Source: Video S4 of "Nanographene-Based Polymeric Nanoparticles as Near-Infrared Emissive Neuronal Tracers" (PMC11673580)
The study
The authors pack a fluorescent nanographene (DBDNC) into polymer nanoparticles and test how cells take them up and move them, in HEK293T cells and in primary mouse dorsal root ganglion sensory neurons.

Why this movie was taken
Neurons were grown for 14 days in a PDMS microfluidic device whose soma chamber and axonal chamber are joined by narrow microchannels. Nanoparticles were added only to the axonal chamber, left for 6–24 h and washed out before live confocal imaging at 37 °C. This is the spot/surface rendering (Imaris) of the nanoparticle signal (red) from the companion live recording, Video S3. The view is one tall strip with a grey background image and a measurement grid. No end is labelled, so which is the soma side must be judged from the image. No clock or scale bar is visible; the interval for this movie is not stated (live imaging was generally about 1.2 s per frame). Many file frames are duplicates.

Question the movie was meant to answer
Where are the nanoparticles along the device, and do they move, and if so in which direction?

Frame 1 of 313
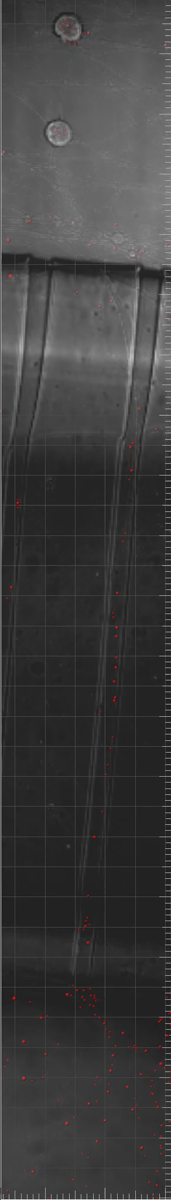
Sensory neurons from dorsal root ganglia are growing here in a two-chamber device, with axons reaching through narrow microchannels from the soma chamber into the axonal chamber. The end holding two large, round, phase-bright cells is most likely the soma side. Fine neurite-like fibres run across the floor near them toward the channel mouths. The opposite end shows no cell bodies and the most scattered nanoparticle spots, as expected of the axonal chamber where particles were added.

In axons generally, endocytosed cargo enters endosomes that dynein pulls along microtubules toward the soma, often at around a micrometre per second with pauses, while kinesins carry cargo outward. The recording asks whether nanoparticles use this traffic, and in which direction.

Nanoparticles already span the device: they cluster at the axonal mouth of one channel, form a file along that channel, and are sparse among the soma-side fibres. About six spots lie within the outline of the nearer cell body, and several on or beside the other. After 6–24 h of loading, this fits uptake by distal axons and retrograde delivery before filming began. One frame cannot show movement, however, and leakage through the channels, surface-bound particles or autofluorescent lysosomes detected as spots remain possible.

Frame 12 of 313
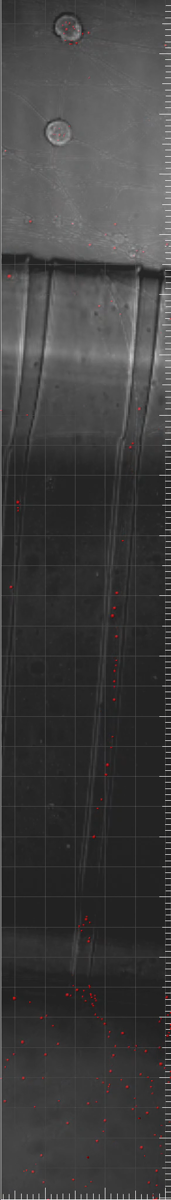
Most nanoparticles hold their sites while small ones between them come and go, as expected of axonal endosomes that are mostly paused and only partly detected. In the axonal chamber, a beaded row of spots leads from the channel mouth and probably traces an axon or a small bundle, with most larger spots along and beside it holding position. One larger spot in the row is lost and then returns to the same place. Small spots in the row and in the cluster at the mouth regroup, and one gap fills while another opens.

In the channel, several spots hold their place while the gaps between them fill or empty. Short hops by motor-driven endosomes would do this, but so would dim particles leaving focus or falling below the spot-detection threshold. Neighbours are too close together to follow one particle with confidence, so no net direction, toward the soma or away, can be assigned yet. One spot near the channel's soma end disappears without reappearing farther on.

Spots persist at both cell bodies, about six in the nearer one before and after, with no visible arrival. The steady spots could be stalled endosomes, lysosomes or particles stuck to the surface.

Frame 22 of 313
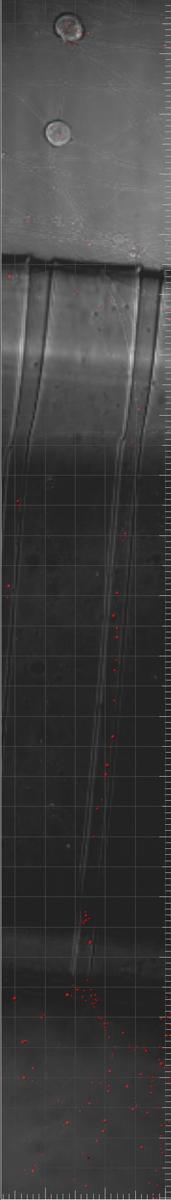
Most nanoparticles in the channel seem held at fixed sites, with no sustained run toward or away from the soma. Several spots keep their places along the axon path, and some that vanish return at nearly the same positions, including one midway along the file that is lost for most of the interval. Cargo paused in endosomes or lysosomes, dipping in and out of focus or detection, explains this more simply than repeated motor-driven hops.

In the axonal chamber, the larger particles beside the beaded row stay anchored, while small spots within the row shift, pair and separate. Some may be endosomes making short movements along axons, but crowding and intermittent detection could produce the same pattern.

The cell bodies show no new arrivals. The nearer one falls from about six spots to four with none seen leaving, and a spot near the soma-side end of the channel fades without a visible onward path. Earlier retrograde delivery remains possible, but this interval does not show it.

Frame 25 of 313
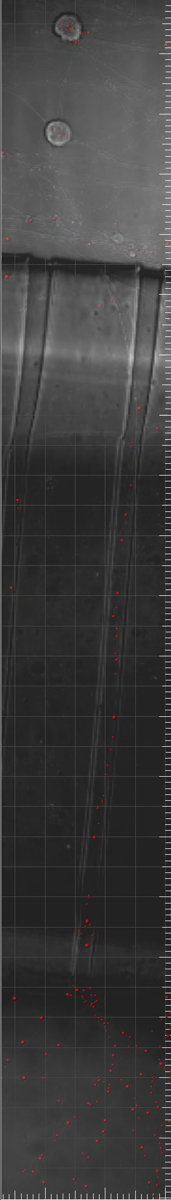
The nanoparticle pattern breaks rather than evolves here, so the change most likely marks a gap or restart in the recording and says little about transport. Every region changes in one step, far more than at any earlier update, and the soma-side background, which had brightened steadily, falls back below its opening level. The nearer cell body goes from four spots to about seven, close to the six seen at the start, so its particles were probably there throughout, perhaps in endosomes or lysosomes. Spots also appear among the neurites, near the channel's soma end and in the axonal chamber; axonal transport could not supply such separated places together.

Along the channel, several particles keep their sites. A large midway spot appears between a spot that is lost on its soma side and one that weakens on its axonal side. A hop in either direction would fit this equally well, and the break in time makes both weak. Larger particles in the axonal chamber mostly hold still. Net transport toward the soma remains plausible but unproven.

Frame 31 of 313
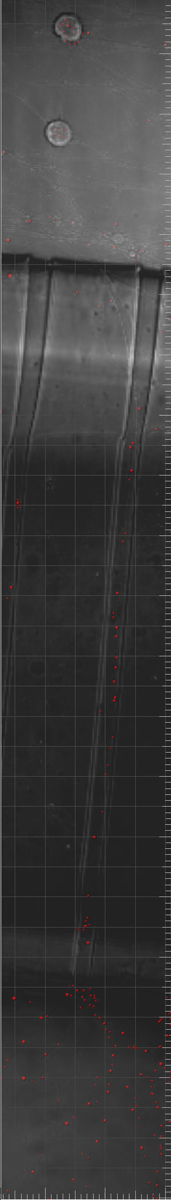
One cargo in the channel axons may step toward the soma, the direction dynein carries endosomes. The large midway spot disappears, and a close pair appears about three-quarters of a cell-body diameter closer to the soma and holds there. The companion fluorescence recording agrees that signal falls at the first site and rises at the second, although both sites carry a fainter glow throughout. Near the soma-side end, two spots are lost and another appears ahead of them, up to one and a half grid squares closer to the soma, then stays. A pause after a retrograde run would look like this, but no intermediate positions link the sites, and neighbouring particles can blink in and out of detection. Other channel spots hold their places.

In the axonal chamber, the larger particles stay anchored while small spots thin out along the row and beyond. The nearer cell body ends with about six spots and shows no lasting gain. The final pattern matches the opening frame spot for spot, so the recording has probably looped, and later repeats should count once.

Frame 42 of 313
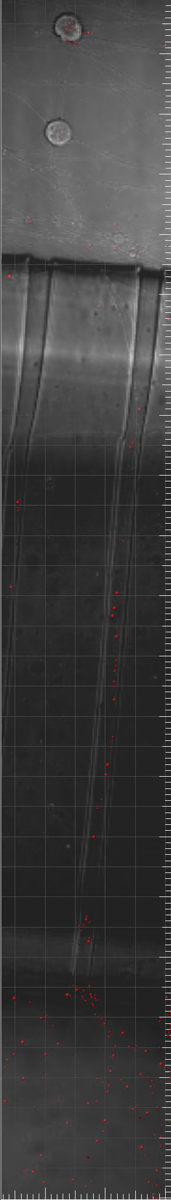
Most cargo along the channel stays parked, and no particle makes a sustained run toward the soma. The midway pair that may just have stepped forward keeps its site, while the spot near the soma-side end disappears without a visible onward path. In the soma half, a faint spot gives way to a stronger one slightly closer to the soma, then a second strengthens just behind it as a particle farther back drops out. A brief dynein-driven hop could do this, but so could separate paused endosomes or lysosomes detected in turn.

A larger particle in the beaded row of the axonal chamber shows the pitfall: it fades, disappears, then returns at the same site while its neighbours hold still. Loss of focus or detection explains this better than leaving and coming back. The nearer cell body has about six spots before and after, so there is neither delivery nor loss. These images repeat those between frames 1 and 12, so they add no independent evidence.

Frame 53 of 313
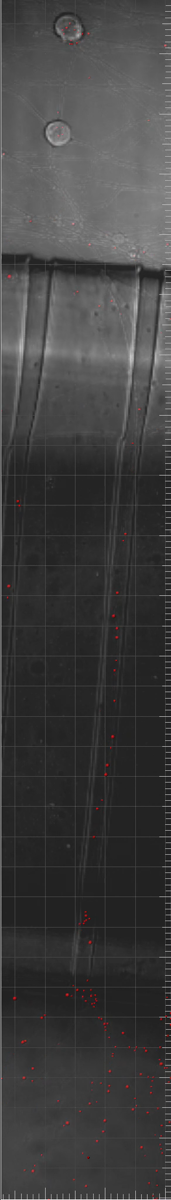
Most nanoparticles in the channel axons remain parked, and some of the apparent hopping looks like alternation between neighbouring fixed sites. In the soma half, one of two adjacent spots is lost, then its neighbour disappears as the first returns slightly farther from the soma. Nearer the axonal chamber, another close pair shows first one member, then the other, and finally both at the same positions. Separate endosomes or lysosomes, each holding still while drifting in and out of focus or detection, explain this better than motors repeatedly reversing. The same kind of exchange could underlie any single apparent step toward the soma.

In the axonal chamber, the larger particles stay anchored. Small spots along the beaded row and its side branch regroup, but several return to earlier positions, so short-range jostling is possible while net transport is not shown. The nearer cell body falls from about six spots to four, with none seen leaving. This stretch repeats the images between frames 12 and 22, so it illustrates the alternation again rather than confirming it.

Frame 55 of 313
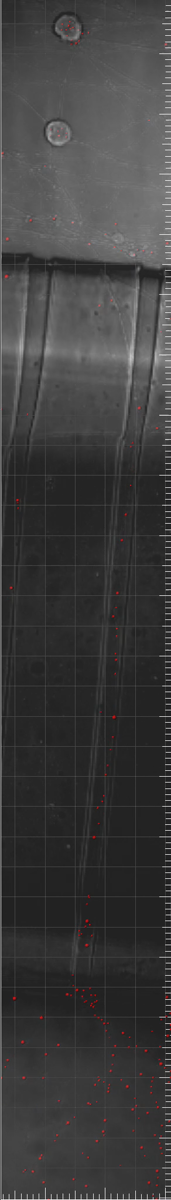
The view returns to the images first shown at frame 25, so the sudden gain in nanoparticles is the recording starting again, not a wave of deliveries. The nearer cell body goes from four spots to about seven in one step, while others appear along the soma-side neurites, near the soma end of the channel and in the axonal chamber. The spot positions match frame 25 throughout, and the soma-side background drops back as it did then. Transport along axons could not fill all these places at once.

The nearer cell body therefore most likely holds a standing store, perhaps in endosomes or lysosomes, and the companion recording shows one persistent glowing mass inside it at every point in the loop. In the channel, the change in midway spots compares the end of the recording with its beginning, so it cannot be read as a hop. Several channel particles and the larger axonal-chamber particles occupy the same sites on both sides of the restart.

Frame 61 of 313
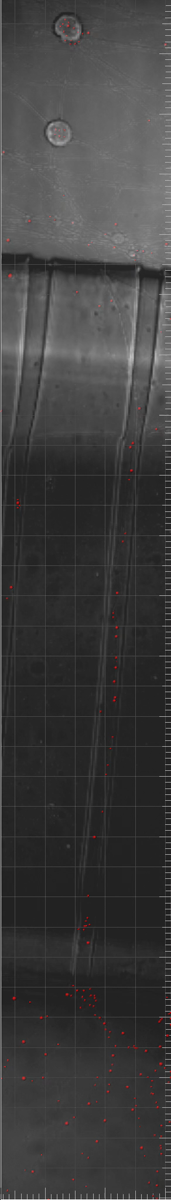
The large midway cargo again gives way to a pair of spots closer to the soma, repeating the one possible dynein-driven step seen between frames 25 and 31. The images are the same, so the repeat adds no new support. Several spots strengthen soma-ward of the lost particle, more than one travelling particle could supply, and parked endosomes or lysosomes becoming detectable must account for some of them. Near the channel's soma end, two spots are lost as another appears ahead of them and stays. No particle is followed through intermediate positions.

Many small spots drop out across the axonal chamber while most larger ones stay anchored, and the axonal-side half of the channel file thins. So broad a loss suggests reduced detection more than departure into axons. On the side branch, close spots line up and then seem to join, probably crowding that the rendering cannot separate rather than endosome fusion. The nearer cell body briefly shows about nine spots, then six, so delivery remains unshown.

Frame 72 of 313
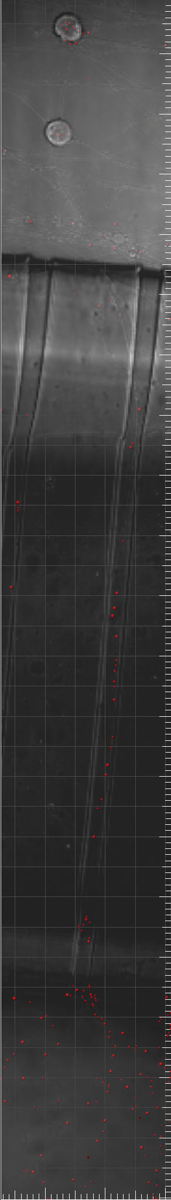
Most of the cargo behaves like a parked population, and the possible step seen just before does not develop into a run. The midway pair keeps its site while nanoparticles reappear in the axonal-side half of the channel file at or near earlier sites. Two spots strengthen in the soma half, one after the other. Endosomes could be arriving there in short dynein-driven hops, but nothing links the spots to a moving particle. Near the channel's soma end, a few particles drop out with no path onward.

In the axonal chamber, a large particle in the beaded row fades, is lost, and returns to the same place beside steady neighbours, which fits lost focus or detection better than transport. The joined spots on the side branch separate again, so they were probably crowded particles rather than fused endosomes. Small local movements along axons remain possible. Neither cell body gains particles, so delivery is still not seen. All of this repeats frames 1 to 12 and 31 to 42.

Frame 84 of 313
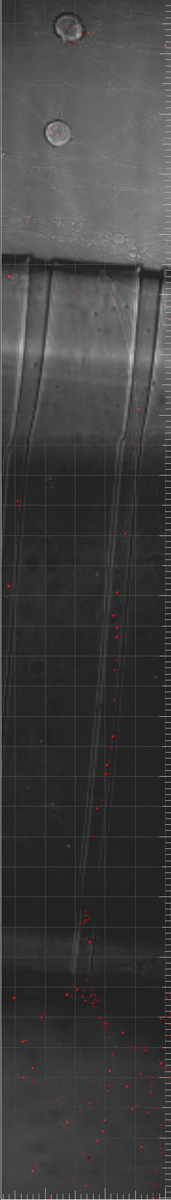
Most nanoparticle cargo stays parked in the axons, and the few changes are trades between fixed sites rather than travel. In the main channel, several spots hold their places throughout. In the soma half, one of two close neighbours drops out while the other, slightly farther from the soma, fades and then returns to its own site. Another pair, nearer the axonal chamber, loses and regains each member in turn. Separate endosomes or lysosomes crossing the detection limit explain this well, though tiny back-and-forth movements remain possible. A spot in the soma half that was barely detected becomes prominent, but no approaching particle accounts for it. The main particles in the neighbouring channel also hold still.

In the axonal chamber, the larger particles remain anchored. One spot along the beaded row stretches, rounds up and then resolves into two, more likely two crowded particles than an endosome dividing. The nearer cell body falls from about six spots to four, and no soma-ward run is visible. The same images ran between frames 42 and 53, so these trades are not new examples.

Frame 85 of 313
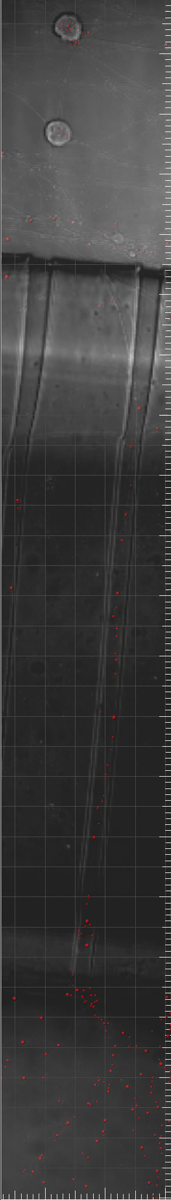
The recording starts over for the third time, so the apparent arrival of nanoparticles at the nearer cell body is not delivery. Its count rises from four to about seven in a single step, while particles emerge at the same moment along the soma-side neurites, near the channel's soma end and in the axonal chamber. Axonal transport could not supply such separated places together. The jumps fall exactly 30 file frames apart and each restores the same spots, as a short looped recording would. The cell most likely holds a standing store throughout.

In the main channel, spots that seem replaced by others closer to the soma compare the end of a pass with its beginning, and so give no evidence of dynein-driven movement. Other channel particles and most larger ones in the axonal chamber occupy their usual sites, as parked endosomes, lysosomes or surface-bound particles would.

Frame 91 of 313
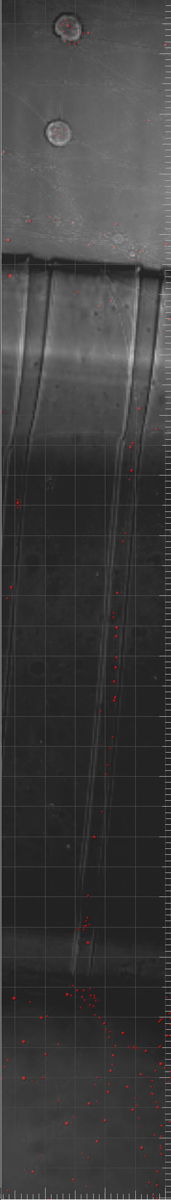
The prominent midway cargo is again lost as a pair appears closer to the soma and stays, the loop's single candidate for a dynein-driven step followed by a pause. Near the channel's soma end, two spots give way to one ahead of them, which then holds. Neither change shows an intermediate position, so separate parked particles crossing the detection limit remain plausible. Other spots in this channel and the main ones in its neighbour hold their sites. The images are those of frames 25 to 31 and 55 to 61, so this is still one observation.

In the axonal chamber, larger particles stay anchored while small ones along the beaded row and its side branch regroup without a common direction. Many small spots farther from the channel mouth drop out, which suggests lost detection rather than departure. The nearer cell body ends at about six spots after briefly showing nine, and neither cell body shows delivery.

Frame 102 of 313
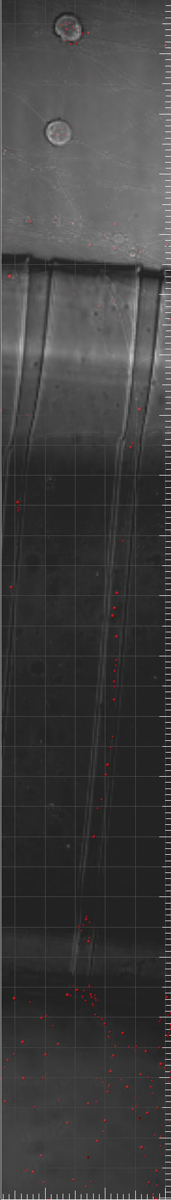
Most nanoparticle cargo in the main channel stays parked, and no soma-ward run is seen. Several spots keep their sites, while some midway are lost and later return at nearly the same positions, as stationary endosomes or lysosomes crossing the detection limit would. In the soma half, a faint spot gives way to a stronger one slightly closer to the soma. A second then appears just behind it as a particle farther back disappears. That could be a short dynein-driven hop, but no path joins the sites. In the axonal half, a pair strengthens and then fades, while a neighbouring particle holds.

In the axonal chamber, a large particle on the beaded row dims, vanishes and returns to its place beside steady neighbours, again favouring lost detection over departure. Small spots on the side branch separate and regroup. The nearer cell body keeps about six spots, so neither delivery nor export is shown. This is the stretch already seen at frames 42 and 72.

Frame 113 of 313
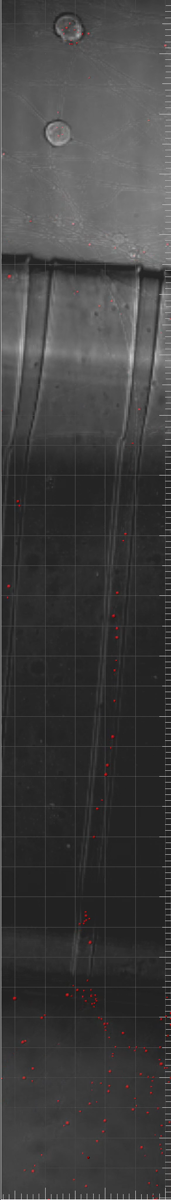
The channel cargo again behaves as a parked population whose members are detected in turn. In the soma half, two close neighbours are seen together, then only the one nearer the soma, and finally only the one behind it, which stays. In the axonal half, another pair loses and regains each member at the same sites. Motors would have to reverse repeatedly to do this, so separate stationary endosomes or lysosomes near the detection limit fit better. Between these pairs, a spot shifts slightly and strengthens or fades near its site, with no particle seen approaching it.

In the axonal chamber, small spots along the beaded row fill and leave gaps beside anchored particles, and one stretches, rounds up and resolves into two, again favouring crowding over a dividing endosome. A short local hop along an axon is possible, though no path links the positions. The nearer cell body falls from about six spots to four, with none seen leaving. These images match frames 53 and 84 spot for spot, so they are a replay.

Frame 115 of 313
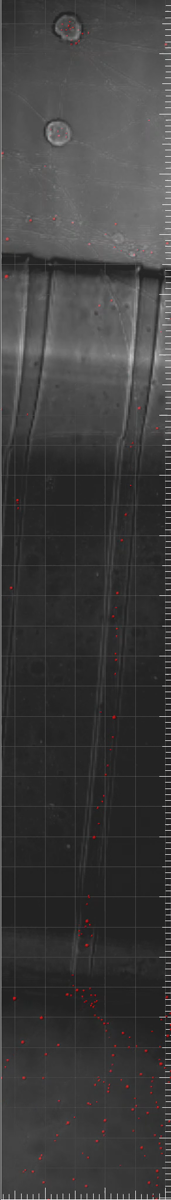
The nearer cell body most likely keeps its nanoparticle store throughout, probably in endosomes or lysosomes, because its count rises from four to about seven in one step that only resets the recording. Particles also emerge along the soma-side neurites and across the axonal chamber, too widely separated to be supplied together by axonal transport. This is the fourth restart at exactly 30-frame spacing. In the companion recording, the glow inside this cell body does not decline through the loop, so the falling spot count reflects how the rendering detects particles rather than export.

In the main channel, spots that seem replaced by ones slightly closer to the soma compare different ends of the recording and are not evidence of dynein-driven displacement. Several spots are found at the same sites before and after. The neighbouring channel's main particles stay put.

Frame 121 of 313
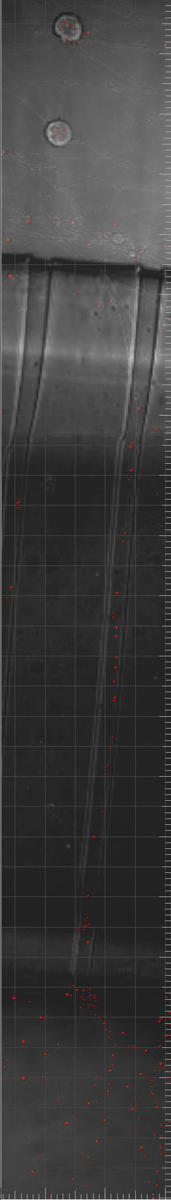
One cargo in the main channel may make a short soma-ward displacement and then pause, as a dynein-driven endosome would. The large midway nanoparticle spot disappears, a pair appears about three-quarters of a cell-body diameter closer to the soma, and it holds there. Near the soma end, two spots are lost as one appears ahead of them. No intermediate positions are seen, so parked particles becoming visible in turn remain possible.

In the axonal chamber, larger particles stay anchored while small spots on the side branch line up and then merge, and others drop out farther away. Neither cell body shows a lasting gain.

These images are the same as those 30, 60 and 90 frames ago, so the repeated soma-ward step counts as one observation, not four. Particles returning to their sites across a restart say nothing about whether cargo is parked.

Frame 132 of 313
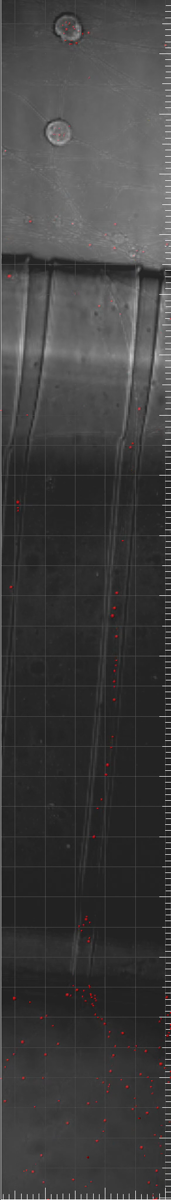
Most nanoparticle cargo in the main channel stays parked, with at most a short hop and no run toward the soma. In the soma half, a faint spot gives way to a stronger one slightly closer to the soma, then a second strengthens just behind it as a particle farther back drops out. A dynein-driven endosome could do this, but parked particles detected in turn would look the same. In the axonal half, a close pair fades while its neighbour holds.

In the axonal chamber, the large beaded-row particle dims, vanishes and returns to its place beside steady neighbours. This happens within a pass, so it favours lost focus or detection over departure. The nearer cell body keeps about six spots, with no sign of delivery or export.

All this repeats the images around frames 42, 72 and 102, so it remains one set of losses and returns.

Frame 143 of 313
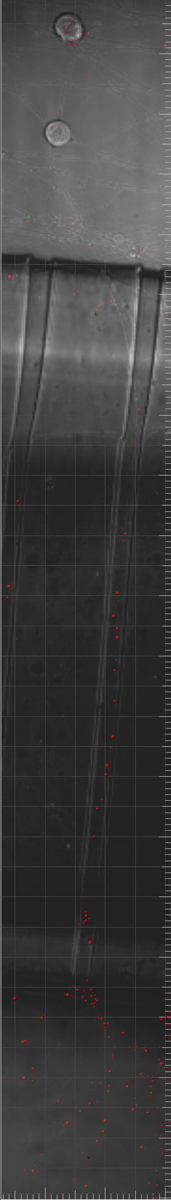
Most nanoparticle cargo in the main channel remains parked, with local exchanges but no sustained run either way. In the soma half, two close neighbours are present, then only the one nearer the soma, then only the one behind it, which stays. In the axonal half, members of another pair drop out and return to their sites, while a particle between these pairs strengthens and shifts slightly soma-ward and back. Paused endosomes or lysosomes jostling near the detection limit would do this. Fast cargo could still be missed, because retrograde endosomes in other sensory neurons average nearly 2 micrometres per second [PMC4674899] and might pass their neighbours between updates.

On the beaded row, a spot stretches, rounds up and later resolves into two, which crowding or brief separation of neighbours would explain. The nearer cell body falls from about six spots to four, with none seen leaving.

This sequence matches frames 53, 84 and 113, so it adds no new example.

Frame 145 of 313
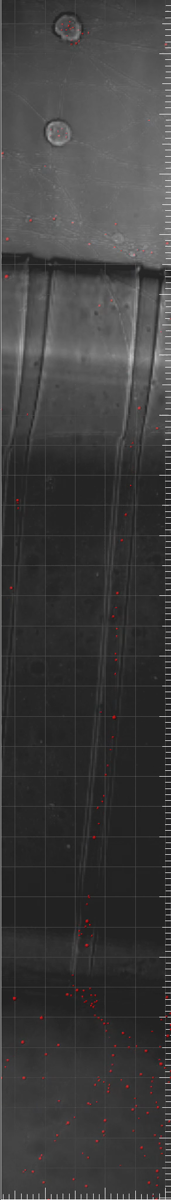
The neurons are shown back at the start of the recording, with nanoparticles spread from the axonal chamber through the channel to the cell bodies. The nearer cell body goes from four spots to about seven in one step, while particles emerge along the soma-side neurites, near the channel's soma end and in the axonal chamber. Axonal transport could not supply all these places together, and this is the fifth such restart at 30-frame spacing.

Read in true order, detected spots in the nearer cell body fluctuate and then fall during each pass. Weak detection explains this better than export, since no particle is seen leaving and the glow inside this cell persists undiminished in the companion recording. The cell body probably holds cargo loaded before filming, plausibly in endosomes or in lysosomes, which in neurons are enriched near the soma [PMC8932522], but the route it took is not shown here.

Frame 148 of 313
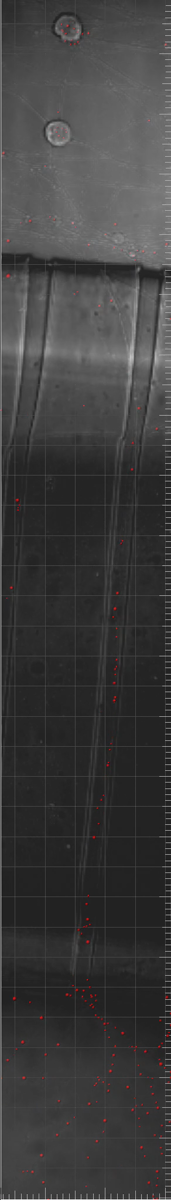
Cargo in the main channel's axons shows its clearest candidate for soma-ward movement, but only across one unseen step. The large midway nanoparticle spot holds still, then is lost in a single update, and a close pair of smaller spots appears about half a grid square closer to the soma. The companion recording shows signal falling at the first site and rising at the second. A dynein-driven endosome carrying particles could do this, although the pair need not be the same cargo. Near the channel's soma end, another spot is lost as one appears about one and a half grid squares ahead. Several more spots emerge soma-ward of the midway pair at the same moment, while others keep their sites. One particle cannot supply them all, so parked endosomes or lysosomes becoming detectable must contribute too. Just on the axonal side, a spot fades as another appears slightly farther from the soma, so the shift is not uniformly retrograde.

In the axonal chamber, most larger particles stay anchored. The nearer cell body rises from about seven spots to nine, but its glow does not rise in the companion recording, so this is not delivery. The step is the one first shown after frame 25, replayed rather than new support.

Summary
Sensory neurons extend axons from the soma chamber through microchannels into the axonal chamber, where nanoparticles were added. In axons generally, endocytosed cargo enters endosomes that dynein carries toward the soma in runs and pauses. Here, nanoparticles already span the device at frame 1: they are most numerous in the axonal chamber, form a file along the main channel, and lie at both cell bodies. This distribution fits uptake by distal axons and retrograde delivery during loading.

Most channel particles and the larger axonal-chamber particles hold their sites, as parked endosomes, lysosomes or surface-bound particles would. Small spots regroup locally, and one or two displacements suggest short soma-ward hops.

The file loops one short recording of ten images, each held for about three file frames. It starts partway through and restarts at frames 25, 55, 85, 115 and 145, when the nearer cell body jumps from four spots to about seven. Repeated events therefore count once. The real elapsed time is unknown, and no delivery to a cell body is seen.

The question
The movie answers partly. It shows location well: frame 1 places spots in the axonal chamber, along the channels, among soma-side neurites and at the cell bodies. The soma end is inferred from those cell bodies.

It does not clearly show movement or direction. The best soma-ward candidate, between frames 25 and 31 and replayed up to frame 148, is a midway particle lost as a pair appears about three-quarters of a cell-body diameter closer to the soma; the companion recording shows the same exchange of signal. A second, near the soma end, spans about one and a half grid squares. Neither has intermediate positions, neither continues, and one neighbouring change goes the other way. Over the main stretch of the channel, about 85% of the companion signal stays in place, and its changes show no net direction. Earlier retrograde delivery is plausible but inferred, and updates may be too sparse to catch fast runs.

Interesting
1. Nanoparticles persist at cell bodies without visible arrivals, perhaps as a lysosomal store. In the nearer cell the spot count falls within each pass while the companion glow does not, so spot number is a poor measure of load. Confidence is moderate for particles at the cells, low for the compartment. Confocal z-stacks with LAMP1 or LysoTracker, plus particle-free controls, would test it. Blocking dynein during loading would test the route.

2. Channel particles appear at recurring sites within a pass, suggesting stalled endosomes or lysosomes, possibly at varicosities. Confidence is moderate that many are parked, low on why. Faster raw movies with tubulin and Rab7 or LAMP1 labels would allow tracking, and axon-free channels would reveal particles stuck to the device.

3. The main channel holds many more particles than its neighbour (frame 1), perhaps because it contains more axons or more actively loading ones. The difference is visible, but its cause is uncertain, since the neighbour's axonal end may lie outside the view. Counting labelled axons per channel and measuring particles per axon would test it; a fluid tracer and axon-free channels would check leakage.

